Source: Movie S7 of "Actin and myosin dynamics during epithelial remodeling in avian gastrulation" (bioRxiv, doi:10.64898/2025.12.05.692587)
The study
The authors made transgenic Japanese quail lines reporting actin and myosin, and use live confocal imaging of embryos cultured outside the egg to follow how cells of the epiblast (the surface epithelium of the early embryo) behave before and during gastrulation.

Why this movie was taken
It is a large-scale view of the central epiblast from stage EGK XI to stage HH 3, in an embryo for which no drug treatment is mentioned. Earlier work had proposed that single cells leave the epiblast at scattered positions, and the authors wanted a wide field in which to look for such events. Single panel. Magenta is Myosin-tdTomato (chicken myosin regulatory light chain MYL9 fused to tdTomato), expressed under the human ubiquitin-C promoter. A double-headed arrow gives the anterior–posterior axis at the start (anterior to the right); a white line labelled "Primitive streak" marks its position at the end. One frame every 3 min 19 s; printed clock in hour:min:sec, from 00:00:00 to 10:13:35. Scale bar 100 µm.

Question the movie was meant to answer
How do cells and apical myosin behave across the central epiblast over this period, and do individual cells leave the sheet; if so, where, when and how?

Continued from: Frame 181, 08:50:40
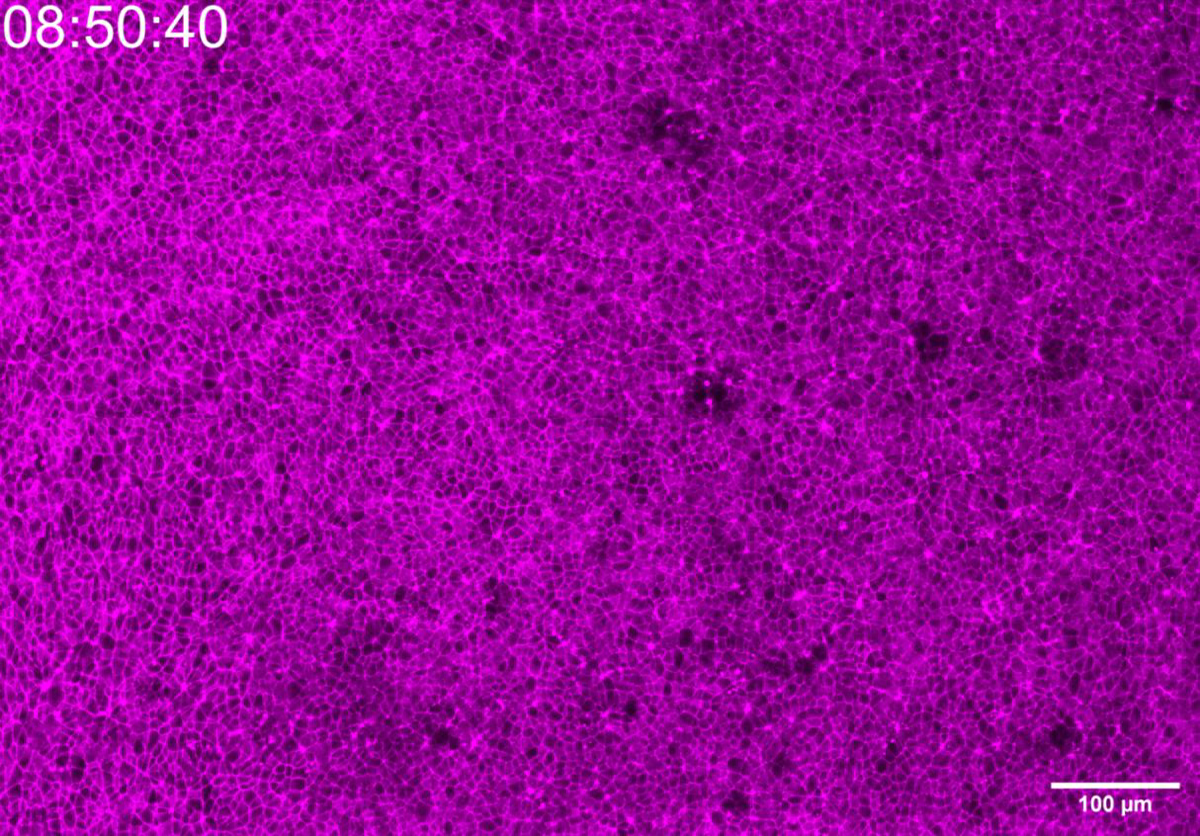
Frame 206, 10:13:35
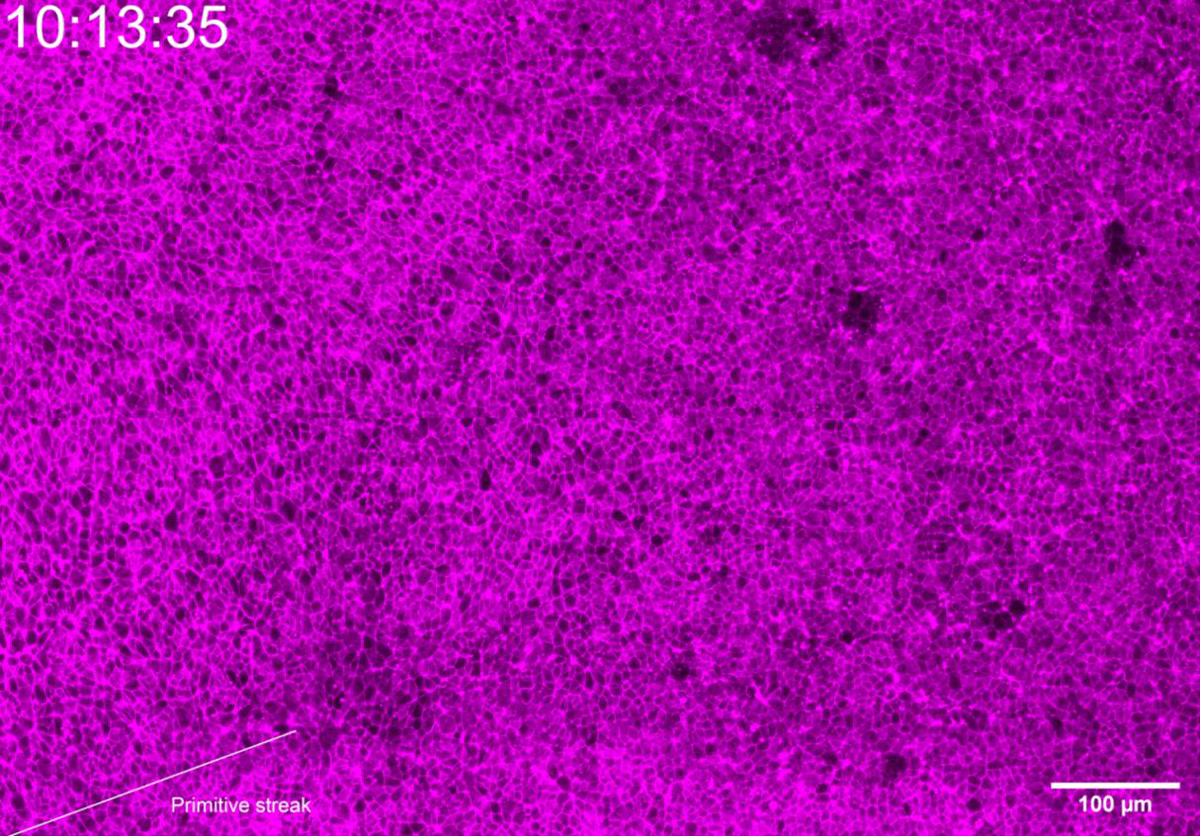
The epiblast is still feeding a forming primitive streak, now marked by a line about 240 µm long at the posterior margin that runs close to the anterior–posterior axis, with most of the field lying on one side of it. Cells beside and ahead of its tip advance about 180–190 µm along its axis, while cells on the posterior flank slow to 75–110 µm and turn toward it, one flank by up to 40–80 µm and the other by about 10–25 µm. The posterior fifth of the field thus narrows by roughly a quarter and lengthens by about as much, whereas the anterior half fans outward by 10–15%. This strengthens the case for convergence behind and divergence ahead. Anterior tissue keeps its pace at about 140–165 µm.

Posterior apices stay elongated across the axis even as their tissue lengthens along it. Stretching of cells therefore cannot account for the extension; neighbour exchange under lateral tension probably does, as in the polarised intercalation described in chick [PMC7511600].

Strong junctional myosin and the coarse, dark-speckled mosaic extend far beyond the streak line, so neither is streak-specific. A dim area by the streak tip stays nearly still while cells flow past; it may be a shallow depression or a focus effect.

The spot-bearing dark patches travel with the sheet; one becomes compact. They may contain dying or departing cells, but in this interval no exit, scattered or at the streak, can be followed at this scale and sampling.

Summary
The epiblast is a continuous epithelium whose cells are linked by myosin-lined junctions, so local forces can move the whole sheet. At 00:00 junctional myosin was thin and even, with scattered bars and spots that more than doubled by 00:20 and were back to the starting level by about 01:00. From about 02:00 the tissue moved posteriorly, slightly contracting both along and across the axis while apices narrowed from about 15 to 12 µm by 06:05. During this phase one cell just anterior to the centre constricted to a bright point (03:12) and disappeared from the surface (about 04:15). The flow then reversed, first at the posterior edge (about 05:20), last near the anterior edge (about 06:00). By 07:24 the whole field was moving anteriorly, with compression and the first sideways spreading ahead of the advancing tissue, and a myosin-rich domain entered from the posterior edge. By 10:13 the streak is marked at the posterior margin; tissue beside it narrows and lengthens while tissue ahead fans out, as known from streak extension in other avian work [PMC7511600]. Myosin intensity reports accumulation, not force. Junctions and cell interiors brightened almost in step, to about three times the starting level, so much of the overall rise is probably reporter build-up.

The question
The movie clearly shows collective flow with its reversal (04:38 to 07:24), and apical myosin changing from sparse, brief foci to a bright junctional network, highest posteriorly (00:00, 07:24, 10:13). It also shows at least one cell losing its apex away from the streak and hours before one is marked: near the centre, slightly anterior, at about 01:15 to 04:15. Its small apex kept a myosin outline, shrank slowly to a vertex point and was lost while neighbours closed over it. The authors enlarge this event as early ingression (Movie S8). The apical view fits that, but does not show the cell body beneath the sheet or exclude death or extrusion. How common such exits are is not settled. Other bright spots, one dwindling posterior apex (by 06:04) and spot-bearing dark patches (05:20 to 10:13) remain candidates only. Rare or rapid exits could be missed at this magnification, and ingression was not followed at the marked streak either, so failure to find more is weak evidence against them.

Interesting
1. Low-myosin patches several cells wide persist for hours and travel with the sheet, some containing bright spots. They could be shallow depressions, patches of weak reporter expression, or groups with dying cells. The persistence is fairly certain, the cause is not. Depth stacks with a membrane marker, plus cleaved-caspase staining, would separate these.

2. The early burst of myosin foci rose and fell across the field within about an hour. It could be a response to mounting or warming, or partly synchronous division. I am moderately confident it is real. Varying the settling time before imaging and adding a chromatin marker would test both.

3. Tissue flowed posteriorly for hours, then reversed in a sweep that crossed the field from posterior to anterior in about 40 min. A push from posterior tissue beginning to converge outside the field could cause this, but that is a guess; the reversal and its order are clear. Whole-embryo velocity maps in several embryos, with laser cuts before and after the reversal, would show whether it is reproducible and how tension changes.

